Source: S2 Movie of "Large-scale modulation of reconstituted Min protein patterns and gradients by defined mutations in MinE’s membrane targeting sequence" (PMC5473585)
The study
The authors reconstitute the E. coli Min system from purified proteins, without living cells, on flat supported lipid bilayers and in cell-shaped PDMS microcompartments. They compare wild-type MinE with versions altered in its membrane targeting sequence. MinD binds membrane when it carries ATP; MinE stimulates MinD's ATPase activity, so that MinD leaves the membrane.

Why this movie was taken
It is the wild-type reference for the compartment experiments. One rod-shaped PDMS compartment (35 µm long, 10 µm wide, 10 µm deep) lined with a bilayer of E. coli polar lipids holds 1 µM MinD (20% of it eGFP-MinD), 1 µM wild-type MinE and ATP; concentrations are those before excess buffer was removed to trap the components inside. The grey signal is eGFP-MinD; MinE is not labelled. Confocal time-lapse, single panel, 121 frames over 4 min (about 2 s per frame, calculated). Scale bar 5 µm. No clock is printed. Compartments look smaller when a lower plane is imaged; the plane is not stated.

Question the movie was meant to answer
How is MinD distributed in a cell-shaped compartment with wild-type MinE, and does this change over time?

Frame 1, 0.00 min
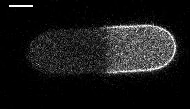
This is a stripped-down bacterial positioning system: two purified proteins, ATP and a lipid bilayer lining a rod-shaped chamber several times longer than a normal *E. coli* cell. From other work, ATP-bound MinD dimerises, inserts its amphipathic helices into the membrane and recruits more MinD as well as MinE. MinE triggers ATP hydrolysis, and MinD drops off, diffuses, exchanges ADP for ATP and can rebind elsewhere. In cells this cycle drives pole-to-pole oscillation, which keeps the division inhibitor MinC, carried by MinD, scarcest at midcell. The experiment asks whether wild-type MinE and geometry alone can produce such a pattern here.

MinD is already strongly polarised in the first frame. eGFP-MinD lines one pole and its adjoining side walls as a continuous rim that stops abruptly near the middle on both sides, while the opposite membrane has almost no rim. The weak signal inside the empty half probably includes soluble MinD. The brighter interior of the occupied half, with its similar boundary, probably includes MinD on the membrane above or below the focal plane, because soluble protein should spread quickly. MinE is unlabelled, so its enrichment at the MinD edge is only expected. One frame cannot distinguish a stable cap from one phase of an oscillation.

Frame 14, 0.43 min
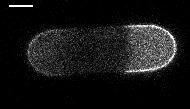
MinD is dismantling its cap from the edge inward and has begun to build a second one at the opposite pole, so the first frame showed a phase of a changing pattern, not a stable cap. Both side-wall edges retreat together by roughly 4 µm in 26 s, apparently faster in the first half of the interval, while the rim behind them stays bright. Loss is therefore concentrated at the edge, as expected if MinE accumulates there and triggers ATP hydrolysis; MinE itself is unseen.

A faint MinD rim emerges around the previously bare pole only toward the end, well before the old cap is gone. Released MinD probably diffuses through the lumen, exchanges ADP for ATP and rebinds there. Rebinding far from the retreating edge, with the middle still dark, fits MinE suppressing reattachment near that edge. Bleaching would not explain this gain, nor would it move a sharp boundary. Full pole-to-pole switching is not yet shown.

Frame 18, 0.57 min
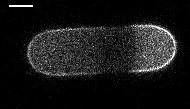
MinD is now filling the second cap faster than it clears the first, so both poles carry membrane-bound MinD at once. The new rim, still dim, brightens and lengthens from the pole along both side walls, its diffuse front advancing roughly 9–10 µm in 8 s. The old cap's edges retreat only about 1.3 µm, and its remaining rim is still much brighter. Their retreat had slowed to under 0.1 µm/s just before the new rim appeared, however, and is now climbing again to about 0.2 µm/s. The lumen between the caps also dimmed by about a fifth as the new rim formed, so rebinding probably draws down the soluble MinD that both caps share.

Sliding of bound MinD along the bilayer cannot plausibly explain such a quick advance, since models use a membrane diffusion constant near 0.01 µm²/s [PMC6922632]. More likely, MinD-ATP binds from the lumen along much of the wall, then recruits more MinD. The newly covered membrane presumably carries little MinE as yet, which would let MinD accumulate.

The MinD-poor zone has narrowed from roughly 13 to 6 µm and now lies beyond midcell, beside the old cap. Its persistence there fits local MinE activity at the retreating edge, though MinE is unseen. The handover remains incomplete.

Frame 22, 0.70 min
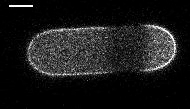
MinD is now transferring from the old cap to the new one faster than before. Both old edges retreat about 2.5 µm toward their pole in 8 s, roughly twice the earlier pace, while the polar rim stays bright. The interior signal near that edge falls too, so MinD is probably also leaving membrane above or below the focal plane. Two causes are plausible. MinE may increasingly outnumber MinD as the cap shrinks, or the growing cap may take the soluble MinD that would otherwise rebind at the old edge. Because the speeding up began as the new rim appeared, competition is at least as good an explanation; MinE is unseen.

The new cap has changed from spreading quickly to mainly filling in. The faint limit of its front advances only about 1–3 µm, versus 9–10 µm before, while its side-wall rim brightens and ends more distinctly. Recruitment by MinD already bound could explain this thickening, and MinE lingering beyond the front may be limiting its spread.

The MinD-poor zone therefore stays near 6 µm wide but shifts toward the old pole, as expected if detachment and rebinding are coupled. The old rim remains brighter, so the switch is still incomplete.

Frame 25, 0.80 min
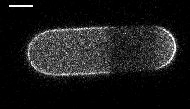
MinD is now clearing the old cap faster than the new cap advances. Both old side-wall edges retreat roughly 2.5 µm in 6 s, quickening from about 0.3 to over 0.4 µm/s, and leave a cap about 4 µm deep around its pole. The interior signal there falls as well, which fits MinD leaving membrane outside the focal plane. The continued acceleration fits MinE increasingly outnumbering the remaining MinD, but it fits equally well a new cap that outcompetes the old edge for soluble MinD. With MinE unlabelled the two cannot be told apart, and local curvature might contribute.

The new cap's front has nearly stalled just past midcell, moving about 1 µm or less, while its rim brightens and its interior boundary sharpens. Freed MinD is thus probably thickening existing membrane patches through recruitment rather than covering new wall. MinE gathering at this front could be halting it, setting up the edge for later retreat.

The MinD-poor zone therefore widens to about 9 µm, so its steady width earlier was transient. The distribution is approaching a mirror image of the first frame, but the old polar rim is still bright.

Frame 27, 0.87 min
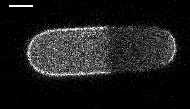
MinD is now emptying the last of the old cap throughout, not only at its edge. The side-wall edges move another 2 µm or so onto the curved pole in 4 s, close to the previous rate. The polar rim that had stayed bright now dims and looks patchier, with little MinD-rich interior left beside it. MinE has probably spread across the whole remnant, so hydrolysis outpaces recruitment everywhere; reduced MinD recruitment in a small patch could add to this.

MinD in the new cap brightens along the pole and side walls, so this is now clearly the dominant cap. Its front stays just past midcell, and its faint leading tail on one wall has gone, leaving a sharper end. This supports a shift from spreading to thickening, with MinE perhaps blocking the front, though a dwindling supply of soluble MinD could also limit its spread.

The MinD-poor zone widens to about 11–12 µm. The half-cycle is nearly complete, but a return switch has not yet been seen.

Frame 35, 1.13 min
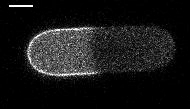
MinD has completed its transfer and begun dismantling the second cap, so the pattern has reversed direction. The last old-pole rim fades within about 6 s, leaving only weak lumen signal. The second cap's front barely moves meanwhile; both side-wall edges then retreat together, by roughly 2–2.5 µm over the final 10 s, while the rim behind them stays bright. MinD loss is again confined to the edge, as in the first cap.

The timing suggests that MinD released from the old cap helped sustain this front. Once that supply ended, MinE-driven detachment probably outpaced recruitment there. MinE gathering at the edge could cause the turn by itself, and the two explanations are compatible.

MinD has not visibly rebuilt a rim at the emptied pole, so detachment again precedes visible rebinding. The lumen signal in the emptied half falls by about a quarter relative to the standing rim, so no pool of soluble MinD is visibly building up there. Nucleotide exchange should not hold MinD back for long, since models use a rate near 6 per second [PMC6922632]. MinE lingering on the emptied membrane is therefore a more likely brake, though unseen. The cap is now roughly the mirror image of the first frame, supporting pole-to-pole oscillation, but a full cycle remains unseen.

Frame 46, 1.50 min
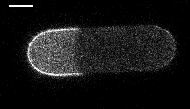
MinD keeps shedding from the second cap's edge and has just begun to rebuild at the pole it emptied, so the return switch is starting. Both side-wall edges retreat together by about 3 µm in 22 s, but slow steadily from about 0.25 µm/s almost to a standstill, under 0.1 µm/s, while the rim behind them stays bright. This matches the first cap's pace and early slowing, so both poles appear to follow the same sequence, with MinE-driven detachment probably concentrated at the edge.

A faint MinD rim becomes clear around the emptied pole only in the last few seconds, about half a minute after the retreat began. The lumen signal in this half stays nearly constant through most of the wait, so soluble MinD does not visibly build up to a threshold, although a small rise could be missed. Residual MinE slowly leaving the emptied membrane could set the delay instead. The pole fills before midcell again, perhaps because it is farthest from MinE at the retreating edge, though curvature could also help.

The two rim onsets are about 65 s apart, suggesting a period near 2 min if the half-cycles are equal. A full cycle is still unseen.

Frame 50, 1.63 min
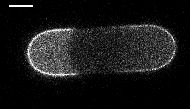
MinD is now rebuilding the first cap from the lumen while the second cap still stands, so the return switch repeats the handover seen about 65 s earlier with the poles exchanged. The faint polar rim becomes continuous within about 2 s, then spreads along both side walls as it brightens. Its diffuse front covers very roughly 7–9 µm in 8 s, similar to the first switch, and the rim fades gradually toward midcell. This again fits MinD-ATP binding along much of the wall and recruiting more, fastest at the pole.

The second cap loses only about 1 µm from each edge, mostly in the last 4 s. Its rim remains the brighter one, perhaps slightly dimmer, so MinE-driven release still seems concentrated at the edge.

The MinD-poor zone shrinks from roughly 16 to 8–10 µm and now spans midcell. Matching spread and retreat at both ends argue against one pole being favoured, but the cycle is not yet complete.

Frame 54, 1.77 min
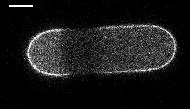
MinD is shifting from rapid coverage to thickening of the rebuilt first cap, while the second cap breaks down faster. The new front advances very roughly 3–5 µm, mostly in the first 4 s, then nearly stalls around midcell. The side-wall rim behind it keeps brightening and its ends become better defined. Recruitment by MinD already bound probably drives this thickening, and MinE gathered beyond the front may be blocking further spread.

Both edges of the second cap retreat about 2 µm in 8 s, up from about 1 µm before. Its interior signal shrinks with them, so MinD is probably also leaving membrane outside the focal plane, while the polar rim holds its brightness. Loss thus still works inward from the edge.

The MinD-poor zone narrows to about 7 µm and lies between midcell and the second cap. This nearly mirrors the arrangement seen about 65 s earlier, so the half-cycle timing holds. The old polar rim is still about a fifth brighter than the new one, with the handover incomplete.

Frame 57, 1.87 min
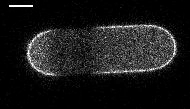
MinD is now leaving the second cap faster than the rebuilt first cap extends, so the return handover has passed from coverage to clearance. Both edges of the second cap retreat together by about 2.5 µm in 6 s, about one and a half times the previous rate, leaving MinD around the pole to a depth of about 5–6 µm. Its interior signal shrinks in step, so membrane outside the focal plane is probably clearing too. The same acceleration came about 65 s earlier at the opposite pole, which makes a feature peculiar to one pole a less likely cause. In both switches the retreat began to quicken as the opposite rim appeared. Competition for soluble MinD could explain that, as could unlabelled MinE outnumbering a shrinking MinD pool.

The first cap's front creeps only about 1–2 µm, to just past midcell, while its rim fills in and its interior boundary sharpens. Incoming MinD therefore probably goes mainly into thickening by recruitment.

The MinD-poor zone widens to about 8–9 µm. The distribution is approaching that of the first frame, but the remaining polar rim is still bright.

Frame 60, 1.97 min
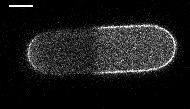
MinD is now stripping the second cap down to a remnant on the curved pole, so the return transfer has entered its final clearance. Its edges retreat about 3–3.5 µm in 6 s, most of it in the last 4 s, leaving an arc about 1.5–2 µm deep. This arc becomes dim and patchy in the last frame and the MinD-rich interior beside it disappears. Loss is therefore no longer confined to the edge. MinE, though unseen, has probably spread through the whole remnant, while so little bound MinD remains that recruitment cannot keep up.

The rebuilt first cap holds its front just past midcell while its side-wall rim brightens and ends sharply, so released MinD probably thickens it rather than extending it. The MinD-poor zone widens to about 12 µm.

The same collapse occurred at the opposite pole around 65 s earlier, supporting equal half-cycles and a period a little over 2 min. A faint remnant still separates this state from the first frame.

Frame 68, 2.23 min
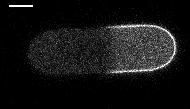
MinD has completed the return transfer and begun dismantling the rebuilt first cap, so the compartment has now gone through a full cycle. The last MinD arc at the second pole disappears within about 6 s, leaving only weak interior signal. The first cap's edges barely move meanwhile, then retreat together by about 2.5 µm, mostly in the last 6 s, while the rim behind them stays bright. Loss is again confined to the edge.

The turn comes just after the other pole empties, as it did about 65 s earlier with the poles exchanged. This repeat supports the idea that MinD from the dying cap balances MinE-driven release at the standing edge, although MinE gathering there could still set the timing alone.

Matching half-cycles give a period of about 130 s, and the recovery of the first cap rules out a one-way relaxation. No rim has reformed at the emptied pole, so visible detachment again precedes rebinding.

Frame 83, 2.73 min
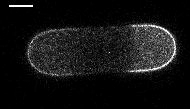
MinD has begun the first handover of a second cycle, refilling the emptied pole while the first cap shrinks. Its two side-wall edges retreat about 4–4.5 µm in 30 s, fastest in the first 6–10 s and slowing to under 0.1 µm/s just before the new rim appears. The rim behind stays bright, so MinE-driven release still seems concentrated at the edge.

A new MinD rim becomes clear around the empty pole only about 24 s into this interval, then brightens within 4 s and reaches very roughly 8–10 µm along the side walls, fading toward midcell. The gain is abrupt, as cooperative recruitment would predict. The lumen signal in the empty half stays flat through the wait, however, so MinD does not visibly accumulate there first; residual MinE on that membrane could impose the delay. Once the rim forms, the MinD-poor lumen dims by roughly a quarter and the old edge starts to retreat faster, as if both caps draw on one soluble pool.

This pole last began refilling about 134 s earlier, so a second landmark supports the period. Undiminished timing and cap size give no sign that ATP is limiting; brightness cannot be compared between frames here, because the display appears rescaled in each. The poles hold MinD longer than midcell, which would leave midcell least inhibited if MinC were present.

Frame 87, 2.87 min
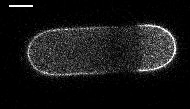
MinD is now covering the refilling half in earnest, and its new rim has spread past midcell while the old cap still stands. The diffuse front advances very roughly 6–8 µm along both side walls in 8 s, mostly in the first 6 s, as the rim behind it brightens and becomes continuous. Such speed again fits MinD-ATP binding from the lumen along much of the wall and recruiting more, on membrane that presumably carries little MinE.

The old cap's edges retreat only about 1–2 µm, and its rim stays brighter, so MinE-driven release still seems concentrated at the edge. The MinD-poor zone shrinks from about 11 to 5 µm and shifts beside the old cap, where MinE, though unseen, probably keeps preventing rebinding.

The first cycle reached a similar arrangement about 130–140 s earlier. The second may lag by a few seconds, but faint fronts make this uncertain. MinD is repeating the same sequence, with handover unfinished.

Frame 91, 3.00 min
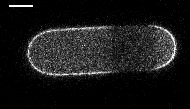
MinD is now leaving the old cap faster than the new cap can extend, so the second cycle is moving from coverage to clearance. The old cap's side-wall edges retreat roughly 3 µm in 8 s, up from about 1–2 µm before, leaving MinD around the pole to a depth of about 4.5–5 µm. The interior signal withdraws with them, so membrane outside the focal plane is probably clearing too, but the polar rim itself does not dim. This acceleration fits unlabelled MinE outnumbering a shrinking MinD pool, or the new cap taking soluble MinD that would have rebound at the old edge.

The new cap's front nearly stalls about 2 µm past midcell. Its side-wall rim brightens to nearly match the old cap's, its faint tail becomes a more distinct end, and an interior boundary emerges. MinD arriving from the lumen is probably thickening existing patches by recruitment, while MinE may be blocking the front.

Because the front was still creeping forward in the first half of these 8 s, the MinD-poor zone widens only slightly overall, by about 1 µm or less, but it shifts toward the old pole. The first cycle passed this state roughly 130–135 s earlier, so the period remains nearly constant, with at most a slight lag.

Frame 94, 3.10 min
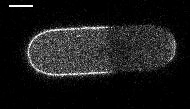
MinD is now collapsing the old cap to a dim remnant, bringing the second cycle to its final clearance. The cap's edges sweep roughly 3–3.5 µm toward the pole in 6 s, about one and a half times the preceding rate, and the MinD-rich interior withdraws with them. The polar rim stays fairly bright for most of this time, then fades abruptly in the last 2 s to a patchy arc about 1–1.5 µm deep, strongest on one side of the pole. Unlabelled MinE has probably spread through the whole remnant, while too little bound MinD remains for recruitment to keep pace. The lopsided end may simply reflect chance in such a small patch.

The new cap's front holds just past midcell while its rim brightens and its ends sharpen, so released MinD probably still goes into thickening.

The MinD-poor zone widens from about 8 to 12 µm. The same pole reached this state about 134 s earlier, so the cycle has repeated with little drift.

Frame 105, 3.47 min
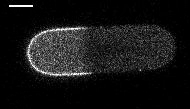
MinD has finished its third pole-to-pole transfer and is already dismantling the cap it has just filled, so the second cycle now repeats the turn seen in the first. The last MinD arc at the old pole disappears within about 4 s, while the standing cap's edges barely move. Both side-wall edges then retreat together, totalling roughly 4–5 µm by the end at a fairly steady 1 µm every 4 s, and the MinD-rich interior boundary follows. The rim behind stays bright, so MinE-driven release again seems confined to the edge.

That the edge again yields just after the other pole empties supports loss of incoming MinD as one trigger, though MinE gathering there would look the same.

No rim has reformed at the emptied pole. The interior appears darkest just beyond the retreating edge and slightly brighter toward that pole, perhaps sparse MinD on membrane outside the focal plane, starting where lingering MinE is weakest. The turn came about 130–135 s earlier in the first cycle, so the period holds.

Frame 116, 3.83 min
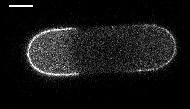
MinD has begun its fourth pole-to-pole transfer, rebuilding the first cap while the second still sheds protein from its edge. Both side-wall edges retreat about 2–3 µm in 22 s, most of it in the first 12 s, while the rim behind stays bright. The slowing repeats the first cycle, so MinE-driven release probably remains confined to the edge.

A MinD rim becomes clear around the emptied pole only in the last 4–6 s, roughly half a minute into the retreat, and reaches about 6–8 µm along the side walls, fading toward midcell. One wall leads slightly, perhaps through chance seeding. The faint interior gradient toward this pole stays unchanged until the rim forms, so it does not show MinD gathering there beforehand. The lumen between the caps then dims by about a fifth, which fits soluble MinD being drawn onto the new cap.

The pole last refilled about 135 s earlier, so the period holds into a second full round. The unchanged timing and cap size suggest that neither ATP nor active protein is running down enough to slow the cycle; absolute brightness cannot test this here. About 13 µm of wall around midcell remains MinD-poor, and the handover is incomplete.

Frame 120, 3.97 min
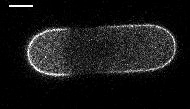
MinD is now covering the refilling half while the second cap still stands, so the fourth transfer has reached the stage where both poles hold bound protein. The new rim becomes continuous around its pole and its diffuse front reaches about midcell, running about 7 µm in 8 s along the wall that lagged and somewhat less along the other. The lagging wall has thus caught up, which fits chance seeding. Both edges of the old cap retreat by only about 2 µm, though gradually faster, from about 0.16 to 0.23 µm/s, and its rim remains brighter. MinD-ATP binding from the lumen, amplified by recruitment, thus again appears to outpace edge-confined, MinE-driven release.

The MinD-poor zone shrinks to about 6–8 µm, lying between midcell and the old cap. The first cycle passed this arrangement about 135 s earlier.

Through nearly two cycles, MinD with wild-type MinE, ATP and membrane has thus sustained regular pole-to-pole oscillation in this compartment, without other cell components. The final handover is unfinished, and one compartment cannot show how geometry sets the pattern.

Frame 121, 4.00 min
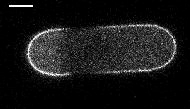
MinD is still filling in the rebuilt first cap, and the movie ends with this fourth transfer unfinished. In these last 2 s the new cap's side-wall rim brightens near its front, which creeps forward by only about 1 µm along both walls. MinD recruitment on already seeded membrane is therefore probably starting to matter more than fresh coverage, as at this stage of the first cycle, though one short step cannot establish the shift. The old cap's edge slips back by roughly 0.5 µm on one wall and hardly at all on the other, within the uncertainty of a noisy boundary, and its rim remains bright.

MinD thus alternates between the poles throughout the movie, with a period near 134 s and caps that return to the same extent and timing. ATP use appears to sustain the oscillation over nearly two cycles. Whether total bound MinD declines cannot be judged, because the display appears rescaled in each frame; within frames, the cap interior is about a sixth dimmer relative to its rim in the second cycle, which could be a small focus change. MinE's place at the edges remains inferred, and longer-term stability was not tested here.

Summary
MinD-ATP binds the bilayer and recruits more MinD; MinE triggers hydrolysis, releasing MinD to rebind elsewhere. Here this cycle drives MinD from pole to pole. At 0.00 min MinD caps one pole to about midcell. Its edges retreat ever more slowly until a new rim appears at the other pole (about 0.37 min), which spreads rapidly and then thickens. The old cap's retreat then accelerates until only a dim polar arc remains at 0.87 min. Soon after that pole empties, the new cap starts shrinking (by 1.13 min). The return transfer begins near 1.5 min, clears the second pole around 2.0 min and completes a full cycle by 2.23 min. A third transfer runs from about 2.6 to just after 3.1 min, and a fourth, begun near 3.8 min, is unfinished at 4.00 min. The period is close to 134 s, with equal half-cycles. Cap extent and timing do not change; absolute brightness cannot be followed, because the display appears rescaled in each frame. MinE is unlabelled, so its action at the cap edges is inferred, although in other work MinE peaks at the trailing edge of MinD waves [PMC3854456].

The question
The movie answers this clearly for this compartment. With wild-type MinE, MinD is polarised on the membrane and its distribution changes periodically, alternating between poles. The frame at 0.00 min shows one cap, 0.87 min nearly its mirror image, and 1.87 min MinD returning; 3.00 min and the unfinished transfer at 4.00 min show repetition. Both poles carry MinD during handovers, so the pattern is not a simple on-off exchange. Over a whole cycle the polar walls carry a MinD rim about 70% of the time, but the central few micrometres only about 25–35%, a time-averaged minimum of the kind that would position division. That minimum is broad, because both caps briefly reach just past midcell. The movie cannot show how typical this compartment is, longer-term stability, MinE's distribution or the effect of altered MinE.

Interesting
1. MinD visibly returns to an empty pole only after about 30–35 s of edge retreat at the other, then spreads faintly to midcell in about 14 s. The lumen signal in the empty half stays flat through most of this wait, so slow build-up of soluble MinD is not seen. Nucleotide exchange, taken as about 6 per second in models [PMC6922632], seems too fast to explain it. Residual MinE on the emptied membrane is a likelier brake, but remains a guess. Labelled MinE and varied MinD concentration would test this.

2. Cap retreat slows to under 0.1 µm/s, then speeds up to 0.5 µm/s or more by final collapse. In all four switches the turn comes within seconds of the new rim appearing, as the MinD-poor lumen dims by about a fifth. Competition for soluble MinD from the growing cap explains this timing well; a rising MinE-to-MinD ratio could add to the later acceleration. The timing is well supported, the cause is not. Two-colour imaging of MinD and MinE, with MinE titration, would test it.

3. The growing cap stalls just past midcell and retreats soon after the other pole empties. Incoming MinD may hold its edge, or MinE may set the timing alone. The sequence is well supported over three completed transfers, but causality is not. Photobleaching one cap and tracking recovery in the other would test MinD transfer; perturbing the MinD supply would test causality.

